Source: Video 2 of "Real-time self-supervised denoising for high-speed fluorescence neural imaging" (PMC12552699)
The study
The authors present FAST, a small neural network trained without clean reference images to remove noise from fluorescence recordings of brain activity, and test it on calcium, voltage and volumetric imaging in mice and zebrafish.

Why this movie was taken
It compares denoising methods on one noisy in vivo calcium recording. The text points to this video in its section on neurons of the mouse vS1 cortical region, filmed by two-photon microscopy; those data come from an earlier publication. The neurons express the calcium sensor GCaMP6s (shown in green, brighter when calcium rises). Six labelled panels show the same field at the same time: RAW (unprocessed), DeepCAD-RT and SRDTrans on top; DeepVid, SUPPORT and FAST below. Differences between panels come from processing, not from different animals or treatments. Originally sampled at 8 Hz, played about 11 times faster; the printed clock runs from 0.00 to 124.75 s. Scale bar 100 µm. No stimulus is mentioned.

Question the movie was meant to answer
How do the neurons, their outlines and their changes in brightness over time look in the raw recording and after each denoising method?

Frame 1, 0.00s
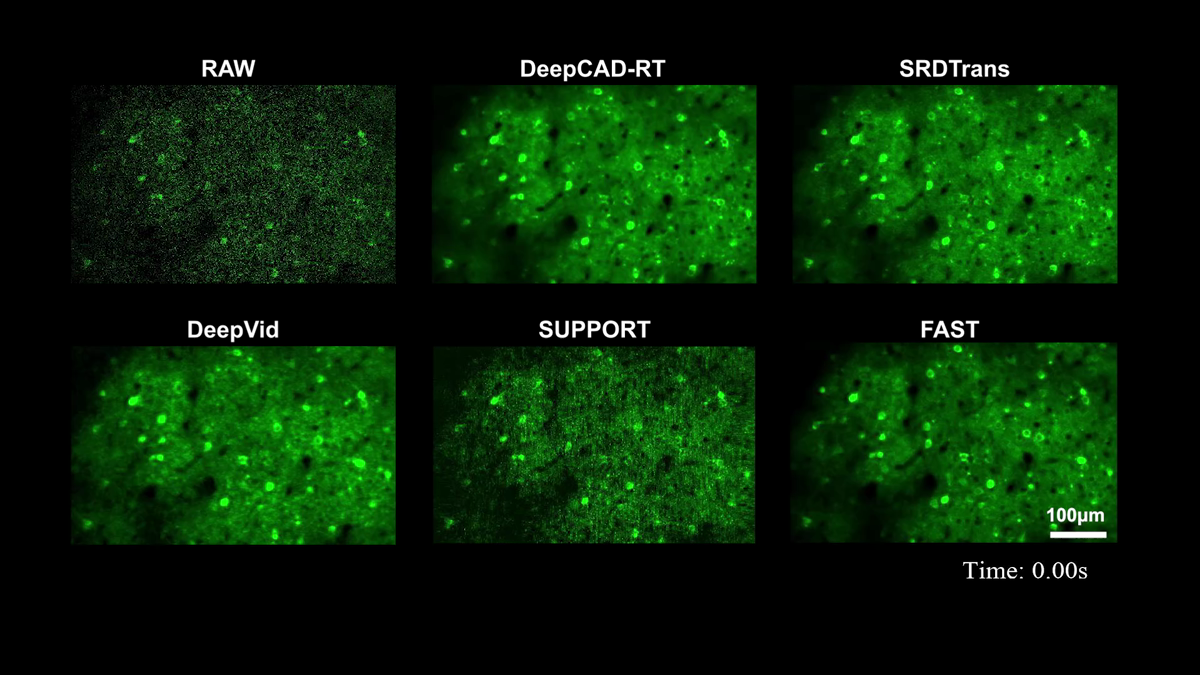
The living mouse's vibrissal somatosensory cortex (vS1), which processes whisker touch, is seen here as one thin optical plane of neuron cell bodies embedded in neuropil, the felt of dendrites and axons that gives the diffuse glow between them. When a neuron fires, voltage-gated channels admit calcium, which binds GCaMP6s and brightens it. From other work, this sensor rises over roughly a hundred or more milliseconds and decays over about a second or longer, so closely spaced spikes merge, and 8 Hz sampling follows bursts better than single spikes.

Several somata appear as rings because the sensor is largely kept out of the nucleus. Others look filled, perhaps from strong expression, high calcium or a cut that misses the nucleus. The large dark gaps and the dark elongated channel are probably blood vessels; smaller holes may be capillaries or unlabelled cells.

At the start, a few dozen somata stand out, but one frame cannot separate active cells from those that simply express more sensor. The raw panel, starved of photons, barely reveals the brightest cells, whereas most denoised panels recover rings and neuropil. The recording will test whether each cell's calcium transients survive that processing, with no stimulus mentioned.

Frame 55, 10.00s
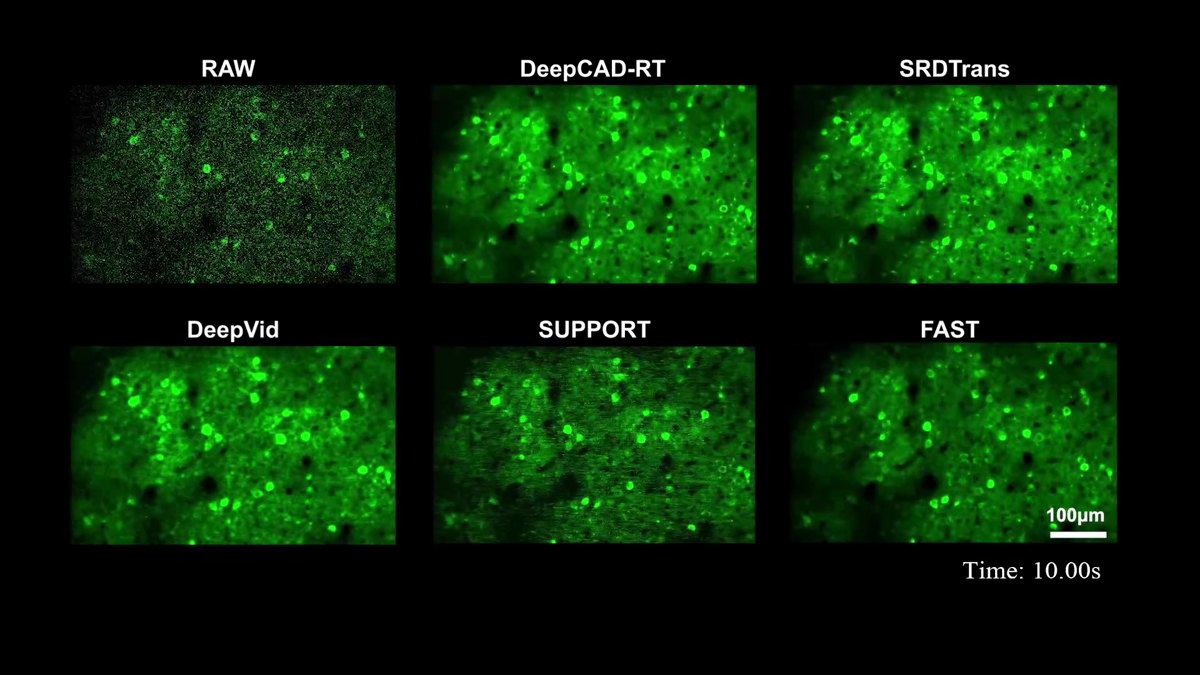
Cortical neurons are firing in a changing set, and two broader, nearly synchronous calcium rises pass through by 10 s. The first peaks near 4.5–5 s, when GCaMP6s in the right-hand neuropil reaches about 20% above its usual level and somata in mid-field, at mid-right and in the upper right brighten; a cell beside the large dark vessel follows. In RAW the filled mid-field soma peaks near 3.7 s and falls to baseline by about 10 s, slower than the sensor alone should decay, so its firing probably tapered off. The vessel-side soma rises near 5 s and again near 7 s, as expected if it fired afresh before the slow sensor had cleared.

Between 8 and 10 s, a different group of somata brightens together with the neuropil, most clearly in the patch beside the upper vessel. Neuropil signal pools calcium in many dendrites and axons, so this suggests shared synaptic input or a spontaneous network event, perhaps linked to whisking or arousal, neither of which is shown. The vessels keep their positions, which argues against lateral tissue movement.

RAW supports the new somata and, averaged over the tissue between cells, both neuropil rises. FAST shrinks the rise beside the vessel and shows almost none on the right.

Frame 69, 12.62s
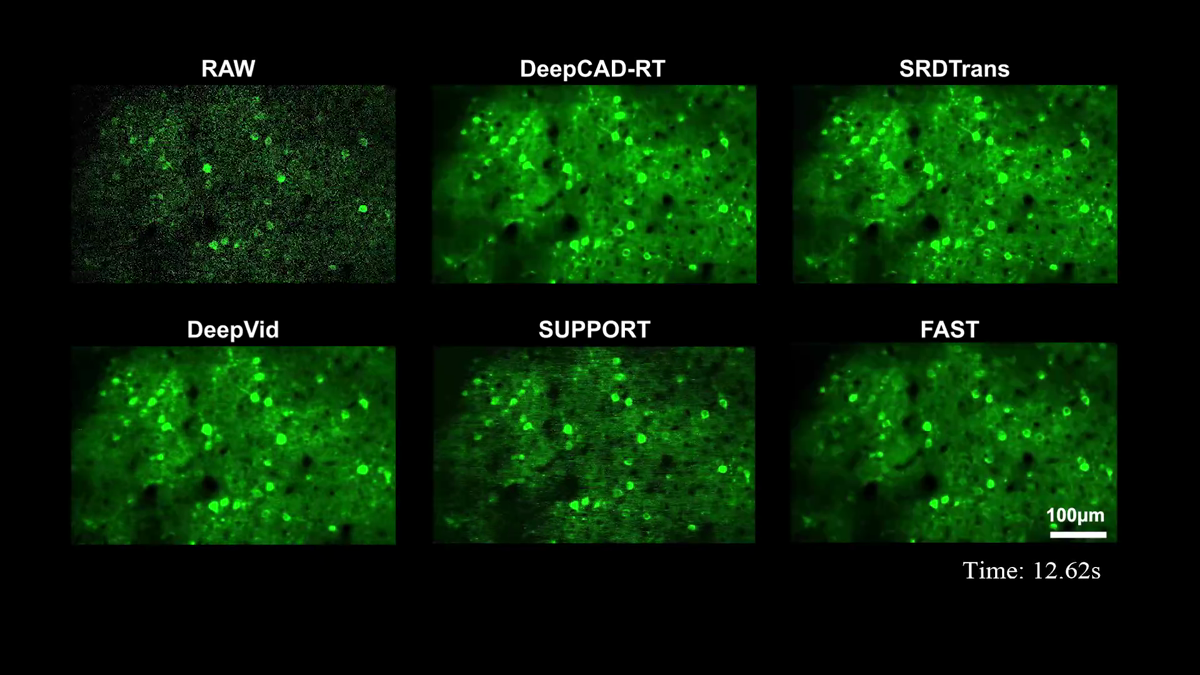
The broad calcium rise crests and then subsides, while firing passes to a new subset of neurons. The neuropil's GCaMP6s signal tops out near 10.5 s on the right and near 11 s in the patch beside the upper vessel, where it stands about 50% above its usual level against about 17% on the right, so the shared input is probably strongest in that patch. By 12.6 s both are falling, as expected if input has dropped and calcium is being pumped out faster than it enters. The sensor's own slow unbinding probably stretches this decay.

Somata are less uniform. A neuron near the right edge begins brightening by about 10.4 s; by 11.1 s a cluster just below the large dark vessel has joined it, along with a second cell beside the upper-middle soma. These stay bright to 12.6 s, while one of two bright mid-right cells and a soma in the upper left dim. Persistent somatic signal over falling neuropil suggests continued local spiking, although slow sensor decay also contributes.

RAW supports the edge neuron and the cluster, so these are not denoising inventions. FAST shows less neuropil decline, having shown less rise.

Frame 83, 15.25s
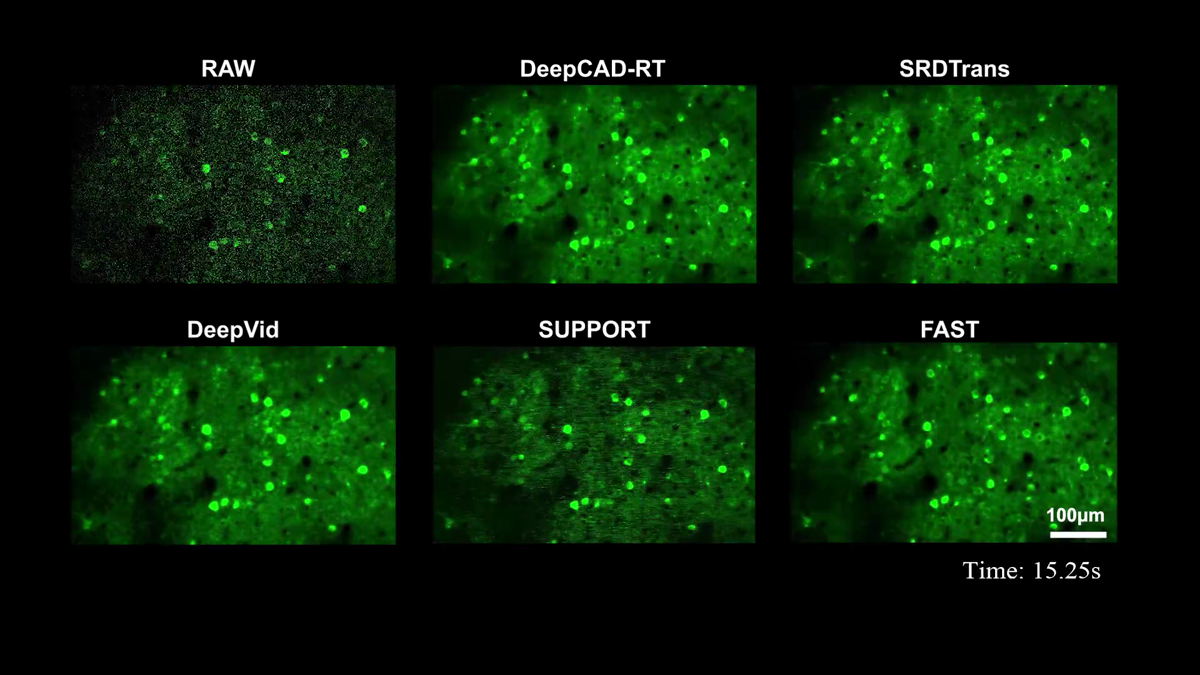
The network event keeps winding down while firing continues in a few neurons. Calcium falls further in the neuropil beside the upper vessel, and many upper-left somata that brightened near 10 s sink toward the background. Ring-shaped cells to the right of the cluster below the large dark vessel also fade. This gradual loss over seconds fits calcium removal combined with slow GCaMP6s decay, without enough new spikes to refill the signal.

Against that decline, a neuron in the upper right, bright earlier and well down by 13 s, brightens again from about 14 s and is strong at 15.25 s; a smaller soma nearer the middle does the same, and the left-edge neuron starts to rise near 14.6 s. All appear in RAW. A second rise cannot be leftover calcium, so it probably reflects separate bursts. FAST shows the upper-right cell recovering about a second before RAW does.

The vessel-side cluster and the right-edge neuron still stand out. Because the raw signal of the right-edge cell is softening, slow decay may now contribute more than sustained firing.

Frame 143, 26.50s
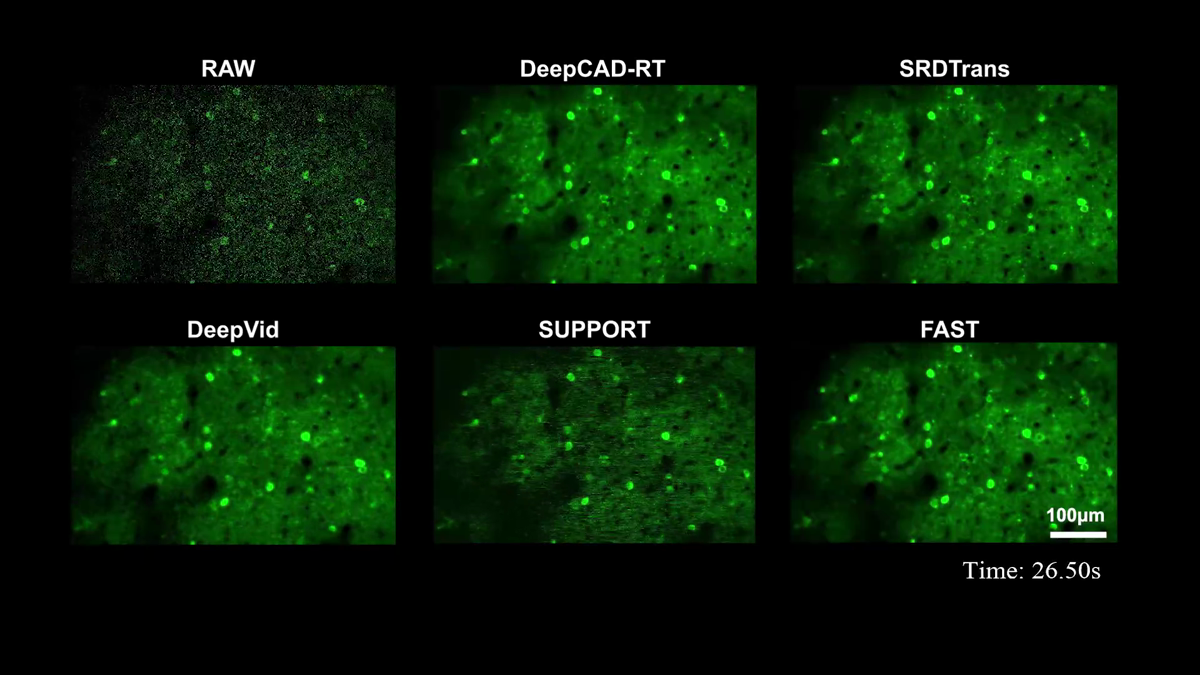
The network has quietened after a smaller resurgence, with firing passing among individual neurons. The left-edge neuron brightens together with its process, probably a dendrite lying in the imaging plane. It peaks near 19 s, weakens, recovers at about 22.9 s and fades. Two bursts are likelier than one slow decay, since sensor unbinding alone cannot produce a second rise. RAW supports this sequence, whereas FAST smooths most of the dip away.

Between about 16.5 and 18 s, a soma beside the upper vessel, a top-edge soma and a mid-right neuron also fire, as right-hand neuropil brightens to a peak around 19–21 s and then dims, suggesting another brief episode of shared input. Meanwhile, the upper-right neuron, the upper-middle somata that were bright at 15 s and most of the cluster below the dark vessel lose calcium.

The mid-right neuron loses most of its first burst by 22.5 s in RAW, then brightens again from about 23 s and stays bright; denoised panels near full brightness understate that dip. Near the right edge, a neighbour of the earlier active cell is bright by 22.75 s. Both are visible in RAW, so activity has changed cells rather than merely subsided.

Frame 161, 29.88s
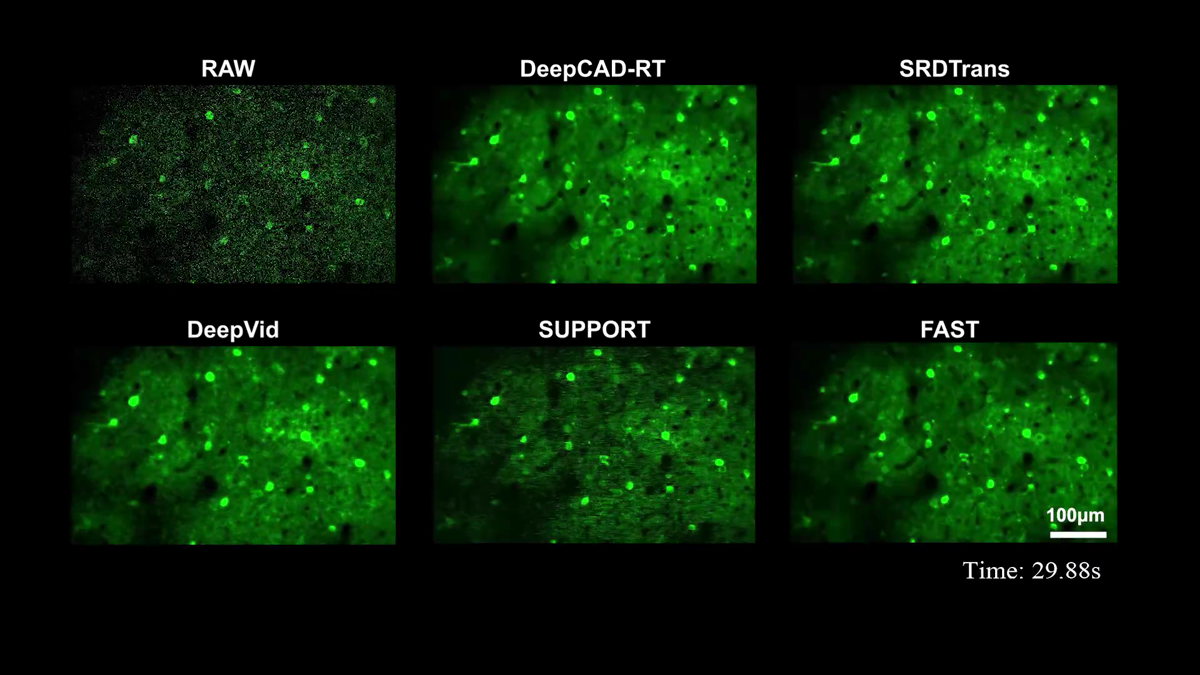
Cortical firing is building again, first in scattered neurons and then across a wider group with a local neuropil surge. By 28.4 s, calcium rises in an upper-middle soma, an irregularly outlined mid-field cell and a small soma below the mid-right neuron; by 28.75 s an upper-left neuron joins them. By 29.9 s the left-edge neuron and its process are bright again, along with a mid-left soma and cells toward the upper right. These staggered onsets suggest recruitment over a second or two rather than one synchronous volley.

Between 29.1 and 29.9 s, neuropil brightens around the already active mid-right neuron. This probably reflects local dendrites and axons sharing input; out-of-focus activity could contribute. Meanwhile, one of the right-edge pair loses calcium, so not every cell joins.

RAW supports the main somatic rises. FAST mutes the neuropil patch and appears to show the upper-left cell bright at 26.5 s, before RAW does, so its onset there is unreliable.

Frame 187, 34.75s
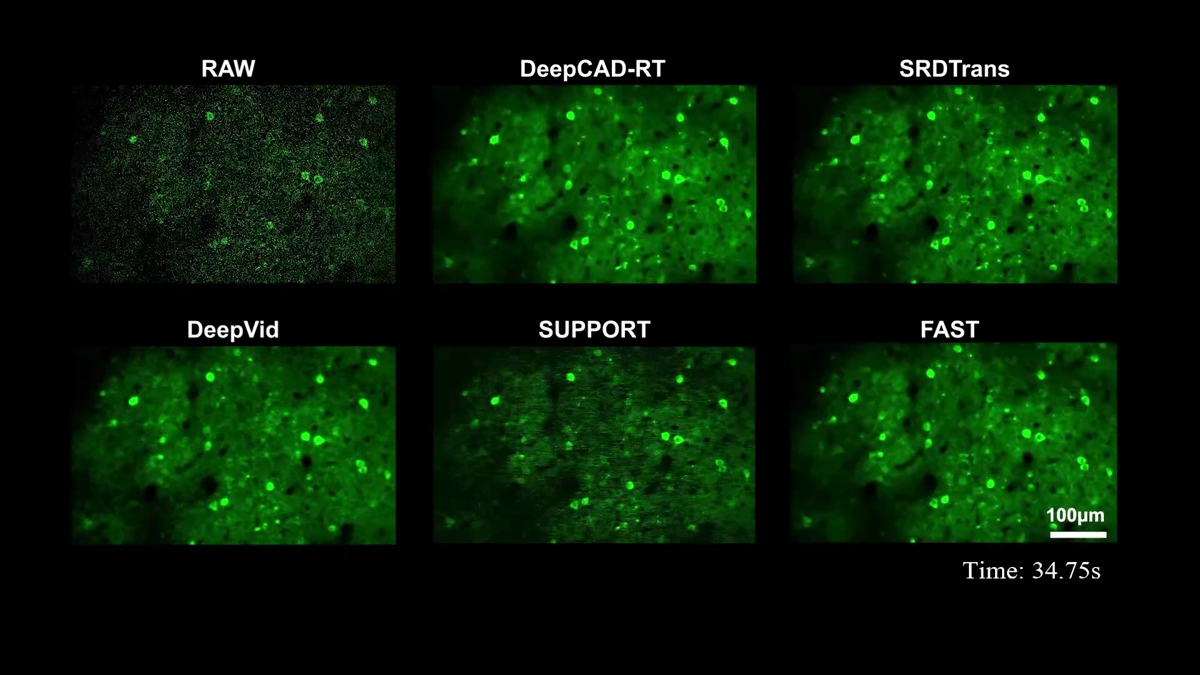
The neuropil surge dies away, and a second group of neurons then fires nearly together. From 29.9 to 32.9 s, GCaMP6s signal fades gradually around the mid-right neuron, and the left-edge neuron and its process dim, consistent with waning local input and calcium clearance. The irregular mid-field cell holds on longer but is lost by 34.0 s.

Between 32.9 and 34.0 s, calcium rises in an immediate neighbour of the mid-right neuron, with a short process; in upper-right and right-edge somata; in a close pair lower on the right; and in a partner beside a cell below the large vessel. These cells are scattered and no comparable neuropil surge returns, so a sparse ensemble probably shares input, although coincidence is possible. Small spots in the lower field may be dendrites or partly sectioned somata.

The mid-right neuron peaks near 31.5 s in RAW and loses about a third of that signal by 34.75 s, so its spiking has probably slowed just as its neighbour starts; denoised panels near full brightness hide this fall. RAW supports the neighbour and the upper-right and right-edge cells; the lower-right pair is less certain there.

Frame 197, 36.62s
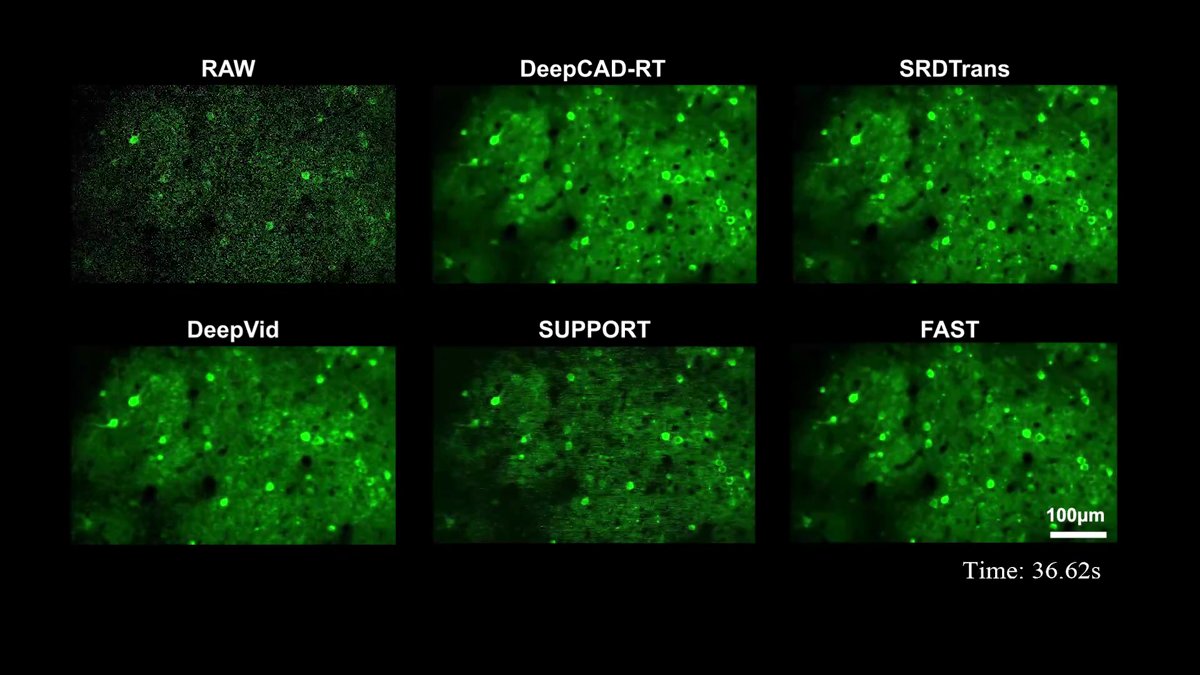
A new episode of shared input is probably starting just as the previous sparse ensemble loses calcium. From about 35.9 to 36.6 s the neuropil's GCaMP6s signal climbs, first around and to the right of the mid-right neuron, then also in the upper-left patch. The rise over several samples suggests building activity in many dendrites and axons, although out-of-focus cells could contribute.

Somata join late in this rise. By 36.25 s a neighbour of the right-edge neuron gains calcium. By 36.6 s so do a soma to the right of the mid-right pair, ring-shaped cells below the close lower-right pair, and the upper-left neuron, whose process is now visible. The left-edge neuron and its process also recover, most strongly in DeepVid.

Meanwhile the mid-right neuron's neighbour and the upper-right cell dim in RAW, and the partner cell below the large vessel fades, so membership is turning over. RAW clearly supports the upper-left rise but not the new right-hand rings; FAST again mutes the neuropil change.

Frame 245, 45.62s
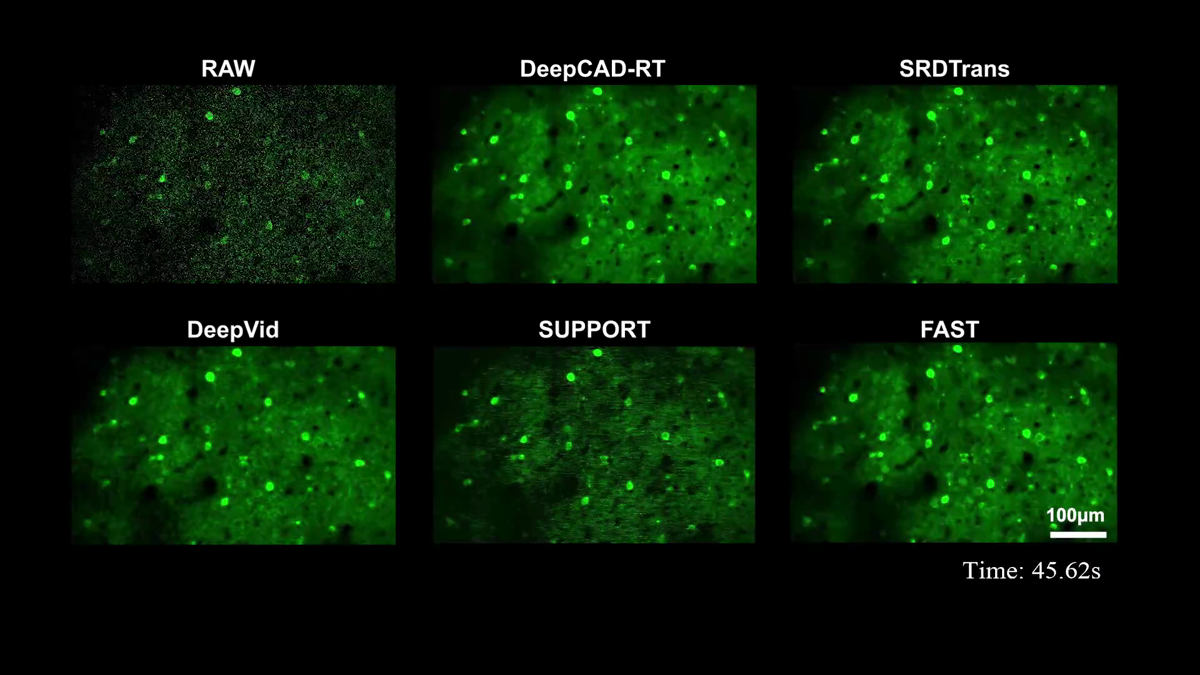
Shared input comes and goes in two short waves, as strong somatic calcium passes from right-hand and left-edge neurons to upper-middle, top-edge and mid-left ones. Right-hand neuropil GCaMP6s dips near 38 s, peaks near 40 s, sinks by 42 s, peaks again at 44 s and is falling by 45.6 s. The left-edge neuron and its process peak near 37.3 s, clearly enough to appear in RAW, and are down to about half by 41 s, a pace that fits waning spikes plus clearance.

During the 40 s wave the irregular mid-field cell regains calcium, the upper-middle soma brightens, and a top-edge soma roughly triples its RAW signal within about a second, probably fresh bursts driven by the common input. The crowded right-hand rings resolve into one persistent bright soma, strongest in RAW near 41 s.

A mid-left soma is bright in RAW from about 42 s, and the upper-middle soma, which had dimmed, fires again by 44–45 s. With the top-edge cell they remain bright at 45.6 s over falling neuropil, so their firing probably outlasts the wave. The upper-left neuron fades after about 42 s. FAST brightens the top-edge soma about a second before RAW does, so its timing there is unreliable.

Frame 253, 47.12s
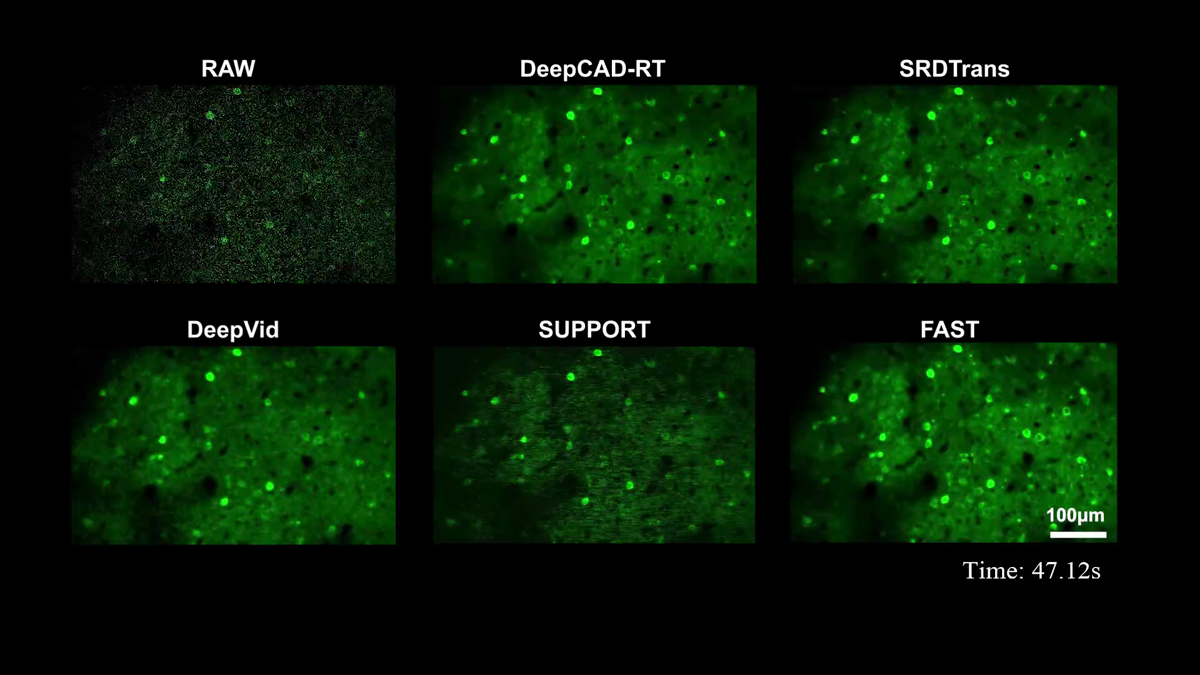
Firing drops out across the right side of the field, while the upper-middle ensemble outlasts it. The mid-right neuron, whose RAW signal had already sunk in steps and briefly rallied near 45 s, loses most of what remains by 46.5 s and by 47.1 s is a dim ring beside its neighbour. That last fall, over roughly 1.5 s, is about what calcium clearance and sensor unbinding would give once spiking stops, so renewed spikes had probably been topping it up. The dark nucleus emerging as cytoplasmic signal falls suggests that its filled look came from high calcium, exaggerated where denoised panels reach full brightness.

The right-edge soma and irregular mid-field cell dim too, and neuropil sinks to about 20% below its usual level on both the right and the upper left, so waning shared input is likely. RAW confirms the mid-right and right-edge losses. FAST still draws clear rings at mid-right, understating the drop there.

The upper-middle and top-edge somata are still bright in RAW, though both are losing calcium, so their firing probably continues at a lower rate; the upper-middle cell's thin process, likely a dendrite, fades.

